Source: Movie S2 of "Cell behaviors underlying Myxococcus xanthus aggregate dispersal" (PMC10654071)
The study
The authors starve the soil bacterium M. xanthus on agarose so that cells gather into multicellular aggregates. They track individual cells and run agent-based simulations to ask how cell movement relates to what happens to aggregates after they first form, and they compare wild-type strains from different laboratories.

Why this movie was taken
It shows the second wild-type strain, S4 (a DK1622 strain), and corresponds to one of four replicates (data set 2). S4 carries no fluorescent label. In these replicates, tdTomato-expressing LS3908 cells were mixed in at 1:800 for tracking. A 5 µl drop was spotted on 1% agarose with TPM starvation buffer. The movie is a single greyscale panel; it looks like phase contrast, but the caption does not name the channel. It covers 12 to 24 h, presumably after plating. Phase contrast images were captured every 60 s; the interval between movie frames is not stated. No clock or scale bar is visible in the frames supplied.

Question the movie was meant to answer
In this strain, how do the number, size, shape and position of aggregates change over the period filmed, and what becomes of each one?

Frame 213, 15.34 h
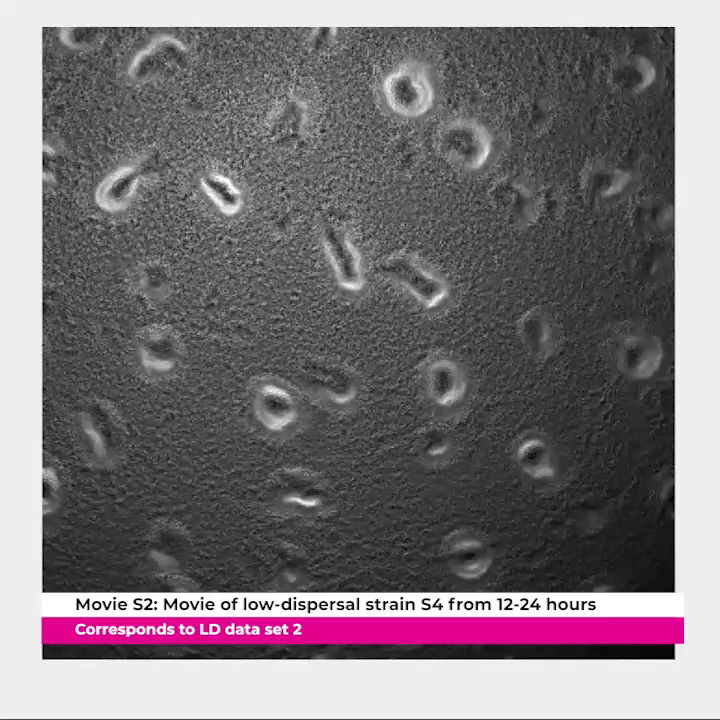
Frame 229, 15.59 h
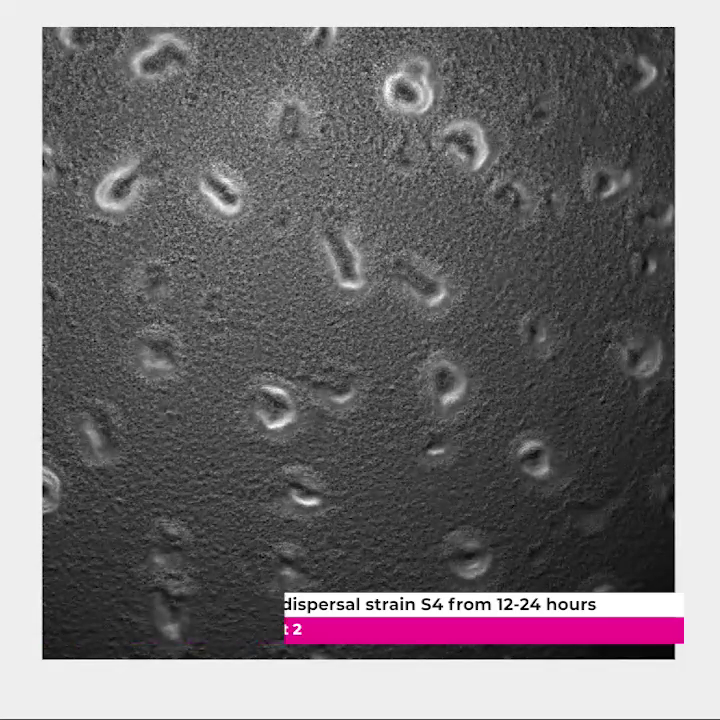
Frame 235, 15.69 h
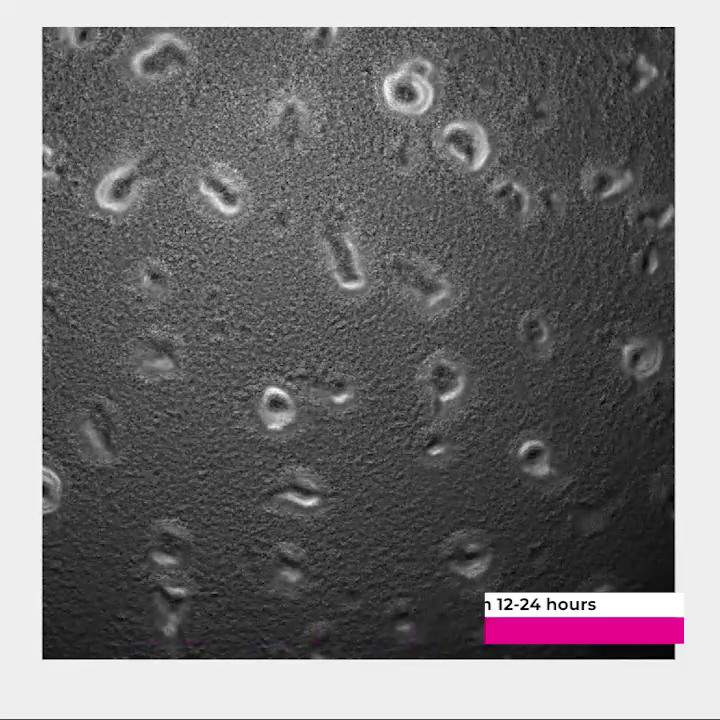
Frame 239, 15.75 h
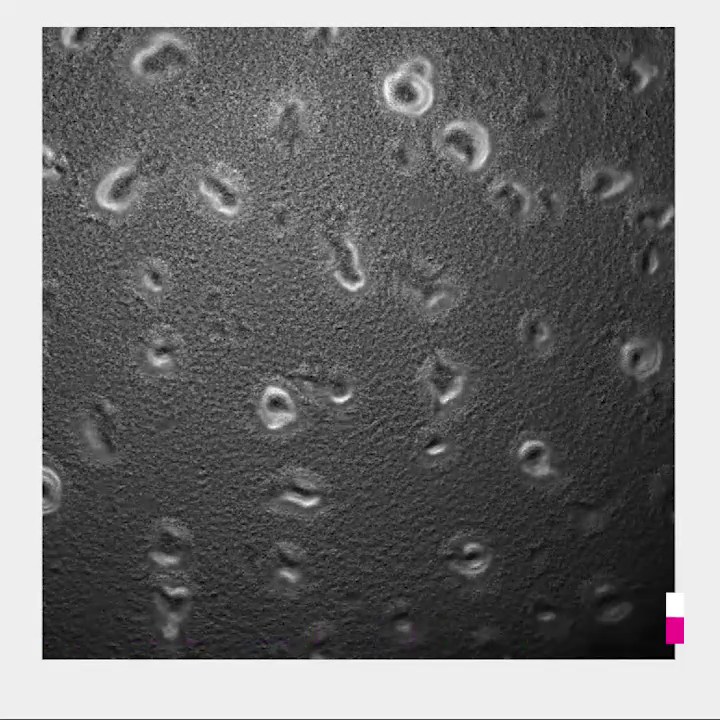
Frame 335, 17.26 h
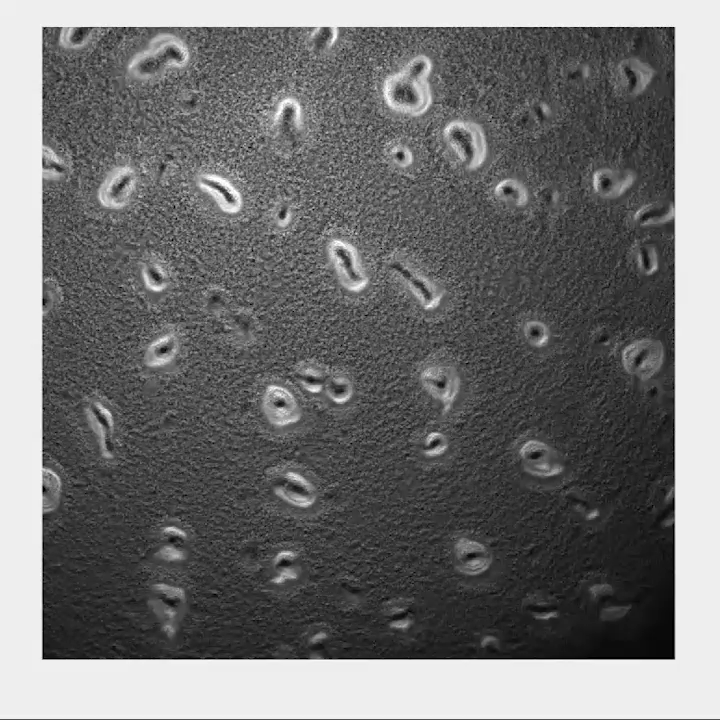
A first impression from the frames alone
Mounds slacken and tighten in repeated pulses about 40 min apart that travel across the lawn. Seen: mounds lose rim contrast, then tighten within minutes. The order repeats across the field, with about half an hour between first and last, and the mat changes too. The mound right of centre has ragged or open outlines near 15.75, 16.46 and 17.13 h and tighter ones at 15.42, 16.11 and 16.79 h. Known: starving M. xanthus can form travelling ripples and coordinate reversals. Inference: mounds may be coupled through the mat by a collective wave of movement or reversal acting on a longer scale than ordinary ripples. The background does not mention this. A physical cause, such as periodic temperature, humidity or agar strain, is still possible, because cells are not resolved and only one replicate is shown.

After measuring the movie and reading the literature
Starving bacterial lawn pulses in slow travelling waves
In one film of a starving Myxococcus lawn, the mounds and the cell layer between them grew more and less active together roughly every 40 minutes for about four to five hours, with the pulse reaching different parts of the field up to about half an hour apart in much the same order each time.

What could not be tested comes first: there is no second S4 movie, no resolved cells, no immotile control and no temperature log. The pulse itself is measured; its cause is not.

When Myxococcus starves, cells pile into mounds that mature over hours. In this S4 field the lawn also pulses. I measured how fast fine texture changes, after removing video-compression steps. At 15-18 h, 504 of 520 tiles beat mainly every 34-48 min, against 27 of 520 at 12-14 h and 23 of 520 after 20.5 h. The period shortens from 44.5 to 37.6 min.

The pulse travels. Neighbours agree in phase at 0.90, against at most 0.065 in shuffled data. The upper right leads the centre and the upper left trails it in six of six separate cycles. The map weakens by cycle six, and the right margin and lower lawn are less orderly than the first reader said.

Mat and mounds beat nearly together. In 9 of 13 marked mounds the rim rhythm is clear, sharpest about 14 min after the local burst; the rim change is only 1-14%, and two mounds show little of it. Apparent local speed varies by about a fifth, but net flow does not clearly swing back and forth. A collective rhythm in activity fits; coordinated reversal is not shown.

Drift is under a third of a pixel and brightness nearly constant, though both carry a little 40-min power. Two independent components are needed, so one shared optical signal does not suffice. The DK10547 movie is not a perfectly clean negative: 10 of 48 tiles pass at the same hours, but the fluctuation is about an eighth as large and mostly in phase; with the field mean removed 6 of 48 remain, against 47 of 48 in S4. A planted 25% pulse was recovered there. A shared environmental influence on unevenly responding cells therefore remains the main rival.

These do not look like ripples, whose crests lie tens of micrometres apart with a reversal clock near 8 min. If the Fig. 1 scale applies, phase moves faster than cells crawl. The closest phenomenon I opened is minute-scale waves on Pseudomonas biofilms.

The paper's S4 figures, 6 and S8, do not show the pulse, and the text does not mention it. Searches found no report, but an important older wave paper was not open. The authors' other three S4 replicates and tracked tdTomato cells would decide.

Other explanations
1) External temperature, humidity or heater cycle, about 15%. For: no log; faint in-phase 40-min power in 10/48 DK10547 tiles, same hours after plating. Against: heat crosses about 1 mm of agar in seconds (inference), so it cannot itself make half-hour lags; period drifts; S4 signal survives field-mean removal in 47/48 tiles. An uneven cell response could still make lags. 2) Ordinary ripples, about 6%. For: known collective waves in this species. Against: ripples are about 46-70 um apart with a reversal clock near 8 min; here areas hundreds of um wide share phase and no crests are seen. 3) Fluorescence exposures, about 4%. For: GFP every 15 min, and blue light can slow aggregation. Against: drifting period; the same schedule is stated for both strains. 4) Mechanical or agar-wetting waves, about 6%. Not tested. 5) Focus, drift or lamp, about 3%. Against: drift range 0.2-0.3 px, brightness amplitude 0.2 of 84 grey levels. For: both carry weak 39-42 min power (brightness in-band 0.43, vertical drift 0.33), which could equally be a consequence of the texture change. 6) Encoder keyframes, about 1%: 28 min, removed; they do explain sudden field-wide sharpness steps.

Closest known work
Nearest opened in this species: PMC3459850 (passages), travelling ripples from reversal signalling; same: collective waves in M. xanthus; differs: ~48-70 um crests, ~8-min reversal clock, prey. PMC8468851 (passages): predation ripples, ~46 um. Nearest in kind: PMC13299615 (passages), pili-driven phase waves on Pseudomonas biofilms, 2-7 min; differs: organism, period, no mounds. Also opened: PMC12368150 ('oscillated' means single-cell pole switching) and PMC7363006; no population pulse in passages found. Left as new: a roughly 40-min, field-wide phase wave shared by mat and maturing mounds. PMC384728 (2004 waves paper) could not be opened; PMC524859 (2004 biochemical oscillator) was seen only as a citation. Older films of rhythmic myxobacterial swarms are an unchecked lead from memory.

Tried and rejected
Tile contrast: confounded by caption and keyframes. First combined flow script returned nothing and was rerun shorter. Oscillating net flow: not found. Late 54-66 min peaks at 20-24 h: band fraction 0.35, not claimed. 'DK10547 has no 40-min power' from the first report: withdrawn, weak in-phase power found. Ten searches gave no match.

